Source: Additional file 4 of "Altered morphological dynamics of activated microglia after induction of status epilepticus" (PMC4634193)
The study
The authors inject mice with kainate to induce status epilepticus (a prolonged seizure), cut acute hippocampal slices 48 h later, and use time-lapse two-photon microscopy to study how microglia move, both at rest and when given a local stimulus. Control littermates receive PBS.

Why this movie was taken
It is the kainate example of the pipette experiment; a control slice is shown in a separate movie. Microglia express GFP (CX3CR1 +/eGFP mice), shown here in greyscale, in CA1 strata radiatum/lacunosum-moleculare. A glass pipette in the slice holds 2Me-ADP (100 µM), an ATP analog that activates the purinergic receptor P2Y12. The pipette is not labelled in the first and last frames. Single panel; each frame is a maximal intensity projection over 20 µm. The printed clock is in minutes and runs from 01:00 to 30:00 over 30 frames, so about 1 min apart; whether its zero is pipette insertion is not stated. Scale bar 10 µm; pixel size 250 nm.

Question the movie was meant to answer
What do the processes and cell bodies of microglia from a kainate-injected mouse do over time when a pipette containing 2Me-ADP is in the slice?

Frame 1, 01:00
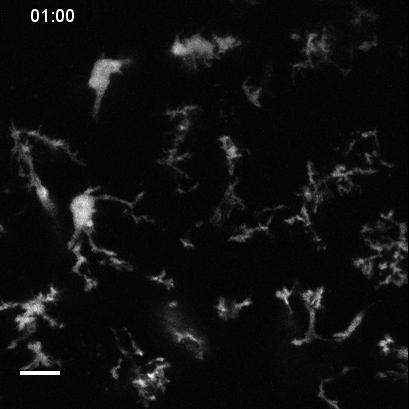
Microglia, the brain's resident immune cells, fill this piece of CA1, and GFP driven from the CX3CR1 locus shows their cell bodies and processes; neurons and astrocytes are present but unlabelled. In healthy tissue, microglia keep their somata almost still while actin-driven processes continually extend and retract. ATP or ADP leaking from damaged or overactive cells activates the Gi-coupled receptor P2Y12, and processes grow up the gradient. Here a pipette of 2Me-ADP imitates such a source. In other work, status epilepticus strengthens purinergic signalling and speeds process movement toward an ATP pipette (PMC6498419), so 48 h after kainate the cells could respond more strongly, and perhaps move their somata too, which is what the movie can test.

At 01:00 no shared direction is obvious. One microglia has a compact, bright soma, roughly 6 µm wide, with branched processes leaving on several sides; two others, one elongated and one broad, have swollen bodies and few, stout processes, compatible with a post-seizure reactive state, though two cells prove little. Many arbors appear without a soma, probably because their cell bodies lie outside the 20 µm projected. In the close-up, a stalk ends in a bushy tuft, and its neighbours have thickened tips. These could be ordinary exploratory endings or an early response to agonist; a single frame cannot distinguish them, or show where the pipette is.

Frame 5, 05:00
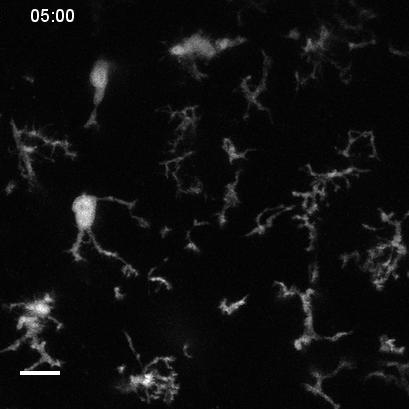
The microglia are remodelling their processes quickly while the clearly resolved soma holds its place, and no common target is evident yet. That compact cell loses the far end of one lower process over the first two or three minutes, leaving fragments that fade. Its neighbouring process shortens, then regrows a few micrometres into a tufted tip by 05:00, at roughly 1–2 µm/min, within the range reported for surveying microglia. Further off, the stalked process replaces its bushy tuft with a branched end, and facing processes begin to bridge the gap to the arbor above it. Actin assembly at some tips and disassembly at others probably underlies this exchange.

A focal shift in the first minute could explain several abrupt losses. The elongated cell's side arm instead fades over about three minutes, and by 05:00 its soma is dimming too, which suggests slow movement out of the imaged depth rather than retraction. With gains and losses pointing different ways, the movement resembles surveillance; if P2Y12 is already being activated, it has not visibly aligned the processes.

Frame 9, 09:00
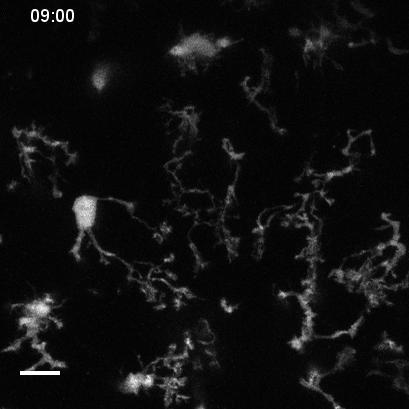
The microglia have shifted from scattered remodelling to directed outgrowth: processes of several arbors now extend toward one shared, still largely empty territory between them. The compact cell's lower process lengthens and branches toward it, arbors above send processes down, the bushy arbor below grows up toward it, and the arbor on the opposite side of the stalk begins to advance, more slowly, at about 1 µm/min. The faster tips gain about 5–10 µm in four minutes, or 1–2.5 µm/min, and many end in bulbous or frilly tips. Convergence from different sides argues against tissue drift and fits P2Y12 sensing of a 2Me-ADP gradient, probably with actin assembly concentrated at the leading tips. The pipette outlet presumably lies in or near that territory, though it cannot be seen.

The compact cell's soma stays put, so its response so far is in the processes. The elongated cell above it loses its lower process as its soma dims, while a soma brightens into view at the base of the bushy arbor, without lateral travel. Opposite changes in two cells suggest that the imaged slab is sliding slowly through the tissue, rather than retraction or migration. The compact cell's regrowth that I called surveillance may already have been early recruitment.

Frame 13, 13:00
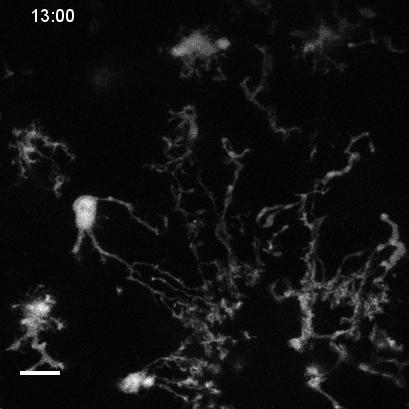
Microglial recruitment has strengthened: several cells now send long, nearly parallel processes into the shared territory, and their tips form a dense front around its remaining empty core. The compact cell's lower arbor turns from a tangle into several thin, straight branches, gaining roughly 5–10 µm. Arbors above grow down by a similar amount, the cell below streams processes sideways, and the bushy arbor opposite advances until it overlaps the vertical stalk. Sustained P2Y12 signalling probably keeps actin assembly at the leading tips.

The compact cell's other processes do not lengthen, and one loses its terminal tuft, so its growth is strongly one-sided. Not every ending joins in: one looped process near the stalk loses its lower extension.

Some tips form rings or hooks about 5 µm across, resembling phagocytic cups or wrapping around unlabelled structures, though no engulfment is visible. The compact soma remains stationary; the dim elongated one nearly disappears without lateral travel, supporting movement out of the imaged depth, by tissue shift or its own migration.

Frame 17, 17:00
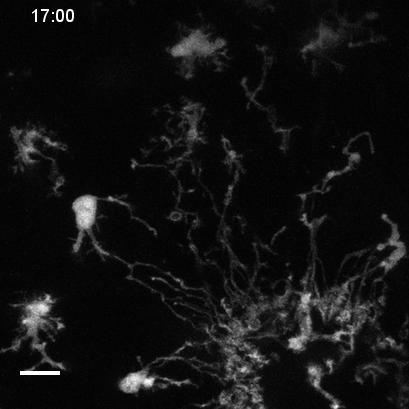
The microglia are now concentrating their process endings at the target: the separate fronts merge into a dense meshwork, while the shafts behind them become long, straight and sparsely branched. The lower cell's front advances about 10 µm in four minutes, roughly 2.5 µm/min, and thin processes begin to cross the upper gap toward the stalk. The stalk's upper shaft loses its frilly covering as material accumulates below. Side branches are probably being dismantled and their membrane and actin reused at the tips under continued P2Y12 signalling.

A dark pocket remains below this bridge, so the pipette outlet may lie there. The looped process near the stalk has gone, yet one upper arbor extends a short branch away from the target, so surveillance-like movement persists alongside recruitment.

The ring beside the stalk keeps its size without visibly closing, which gives no support for engulfment. The compact and lower somata stay put despite this strong process response.

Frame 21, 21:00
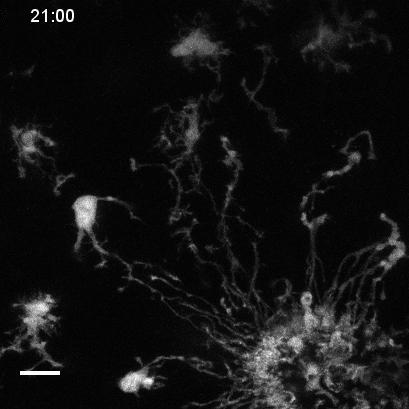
The microglia are closing in on the target: the separate fronts join into a nearly continuous mass and narrow the dark pocket to gaps around the stalk's base and a lower body, both of which already stood there. On the side facing the compact and lower cells, the meshwork moves inward by about 6–9 µm in four minutes, roughly 1.5–2 µm/min, while the opposite arbor's front, which started nearer, gains about 5 µm. The endings are therefore relocating as well as branching, leaving bare, near-parallel shafts. Continued closure supports an agonist source in or near the pocket, although the 20 µm projection may overlay endings at different depths.

Remodelling also becomes more selective. The compact cell's off-target process shortens by about 5 µm, and the lower cell loses a short branch, fitting redistribution of membrane and actin, although some loss could be focal. The broad swollen cell sends a new thin process downward late in the interval, perhaps a delayed, distant response.

The ring on an upper arbor sprouts short side branches and becomes irregular but keeps a lumen, so it could be either a curled, remodelling tip or a cup. The compact and lower somata still do not migrate.

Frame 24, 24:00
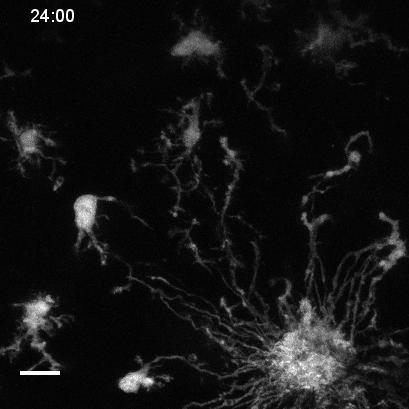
The microglia complete their convergence: their endings pack into one compact cluster about 20 µm across, centred on what was the dark pocket between the stalk's base and the lower body. The meshwork's edges facing the compact and lower cells and the opposite arbor draw inward about 4–6 µm in three minutes, roughly 1.5–2 µm/min, and the internal gaps are mostly filled by 23:00. Trailing shafts now radiate from nearly every visible side, strong evidence for a small agonist source at the centre. The fronts set out from different distances yet reach the core within about two minutes of each other, as the distant ones moved about twice as fast as the nearest. The tips have probably reached the steepest part of the 2Me-ADP gradient and surround the outlet, but the projection cannot separate a solid ball from a shell.

The ringed ending below the stalk loses its lumen as it merges with the cluster, so it looks like a remodelling tip rather than a lasting cup. The ring on the upper arbor shrinks to a bright bead, through collapse or closure, with no cargo visible. The broad swollen cell's downward process breaks off and partly regrows, weak support for a delayed response. Two upper somata keep brightening in place as they enter the imaged depth, and the compact and lower somata stay put.

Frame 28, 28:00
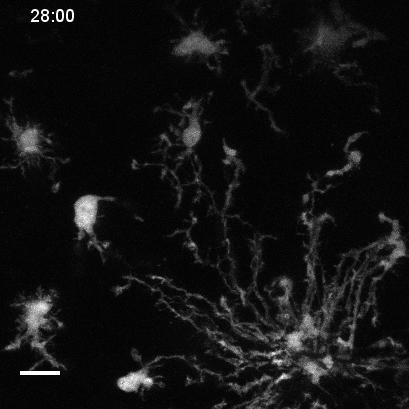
The microglia are now dismantling the cluster they took about fifteen minutes to build. From 25:00 its fine meshwork loosens and spreads, and by 28:00 GFP signal in the core is down to about half its 24:00 level. By 27:00 gaps open between bright clumps, while most shafts keep their course. The finest endings have probably collapsed, with membrane and cytoplasm withdrawing into the shafts. The two main clumps lie within about 1 µm of the stalk's base and the lower body seen before the meshwork covered them, so they are probably those same structures uncovered, perhaps somata, rather than condensed endings.

This fits loss of directional P2Y12 signalling, whether because the pipette was withdrawn, agonist ran low or equalised in the tissue, or the receptors desensitised; the movie cannot separate these. Some change is probably focal: the compact cell's trunk toward the target fades from 24:00 and is gone by 27:00, although the branches beyond it remain. But signal away from the cluster hardly changes, so depth hardly explains so local a collapse.

The convergence was therefore a brief peak rather than a stable enclosure. The hooked ending beside the stalk persists and curls tighter, without visible engulfment, and the compact and lower somata still have not moved.

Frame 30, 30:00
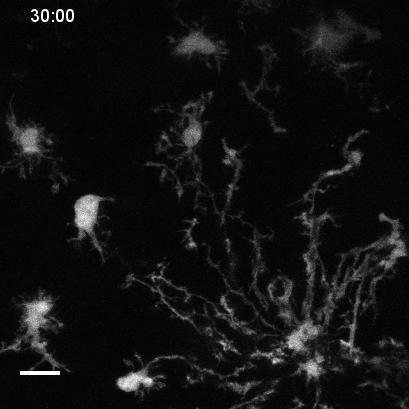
The microglia continue to withdraw from the former target, and the withdrawal is uneven. Many fine shafts running in from the lower cell's side thin or break into beaded segments, and several inner ends now stop roughly 5–10 µm short of the clumps. The thick stalk and much of the opposite arbor keep their course. Peripheral endings are probably disassembling actin as P2Y12 guidance weakens, while thicker shafts last longer; some dim, blurred processes may simply have left the imaged depth.

As the last meshwork clears, the clumps stand out as an upper pair and a star-shaped lower body. They remain where the stalk's base and the lower body stood before recruitment, so two structures beside the source also kept their place; whether they are somata the movie cannot show.

The hook beside the stalk closes by 29:00 into a ring about 6 µm across, around the same spot it has partly encircled since about 11:00. It could be a phagocytic cup around a stationary, unlabelled object, or a tip wrapped round an obstacle; neither cargo nor uptake is visible.

The resolved somata remain in place, so over these 30 minutes the kainate-exposed cells respond chiefly by strong but transient process recruitment. This movie alone cannot show whether seizures enhanced it.

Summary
Microglia sense ATP and ADP through P2Y12, which in other work directs process growth toward the source. Here 2Me-ADP in a pipette imitates that source.

From 01:00 to 05:00 the processes gain and lose branches without a common direction. By 09:00 several arbors extend toward one largely empty territory, and by 17:00 their tips merge into a meshwork on long, sparsely branched shafts. The nearest front advances at about 1 µm/min and the distant ones at about 2–2.5 µm/min, so they reach the core within about two minutes of each other. Cells probably reuse membrane and actin from side branches at the tips.

The meshwork contracts into a cluster about 20 µm across by 24:00. From 25:00 it loosens, and by 30:00 many endings have withdrawn or thinned. Falling agonist, pipette withdrawal, receptor desensitisation or partly focal change could explain this, but the surrounding signal hardly changes, so focus is unlikely to be the main cause.

The two clumps left at 28:00–30:00 lie within about 1 µm of where the stalk's base and a lower body already stood at 17:00. They were therefore probably covered by the meshwork, rather than made of collapsed endings.

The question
Microglia from the kainate-injected mouse send processes from several cells toward a single focus, gather there, then partly withdraw. Frames 09:00, 17:00 and 24:00 show recruitment; 28:00 and 30:00 show dispersal. The compact and lower somata do not migrate toward the focus.

The movie answers clearly for processes and partly for cell bodies: other somata appear or fade without lateral travel, so movement in depth cannot be excluded, and 30 minutes may be too short for slow migration. The field also cuts off one side of the focus. The pipette and its timing are not visible, so linking the focus to 2Me-ADP, and dispersal to its loss, is inference. In the control movie processes also close in as a ring and pack into a cluster, so convergence itself is not caused by seizures. That movie ends at the packed cluster, so it does not show whether dispersal differs; one example of each, with unmatched clocks and fields, cannot show a change in speed.

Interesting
1. The core loses about half its signal within four minutes, after some fifteen minutes of assembly. Microglia may need continuous P2Y12 input to hold their tips in place. I am confident of the dispersal, unsure of its cause. Holding agonist delivery constant, tracking it with a co-loaded dye, and adding a P2Y12 antagonist at the peak would separate the explanations.

2. An ending beside the stalk partly encircles one spot from about 11:00 and closes into a ring about 6 µm across by 29:00. It could be a phagocytic cup, or a tip curled round an obstacle; a smaller ring on an upper arbor shrank to a bead by 24:00 with no visible cargo. My confidence in engulfment is low. Labelling neurons and dying cells, with a lysosomal marker and thin optical sections, would test it.

3. Several somata gradually enter the imaged depth (the lower cell by 09:00, two upper cells by 24:00) while the elongated upper one fades by about 13:00. Such steady, opposite changes in place make slow drift of the slab in depth the likelier reading, with moderate confidence; post-seizure somatic movement remains possible. Deeper stacks registered to fixed landmarks would decide.

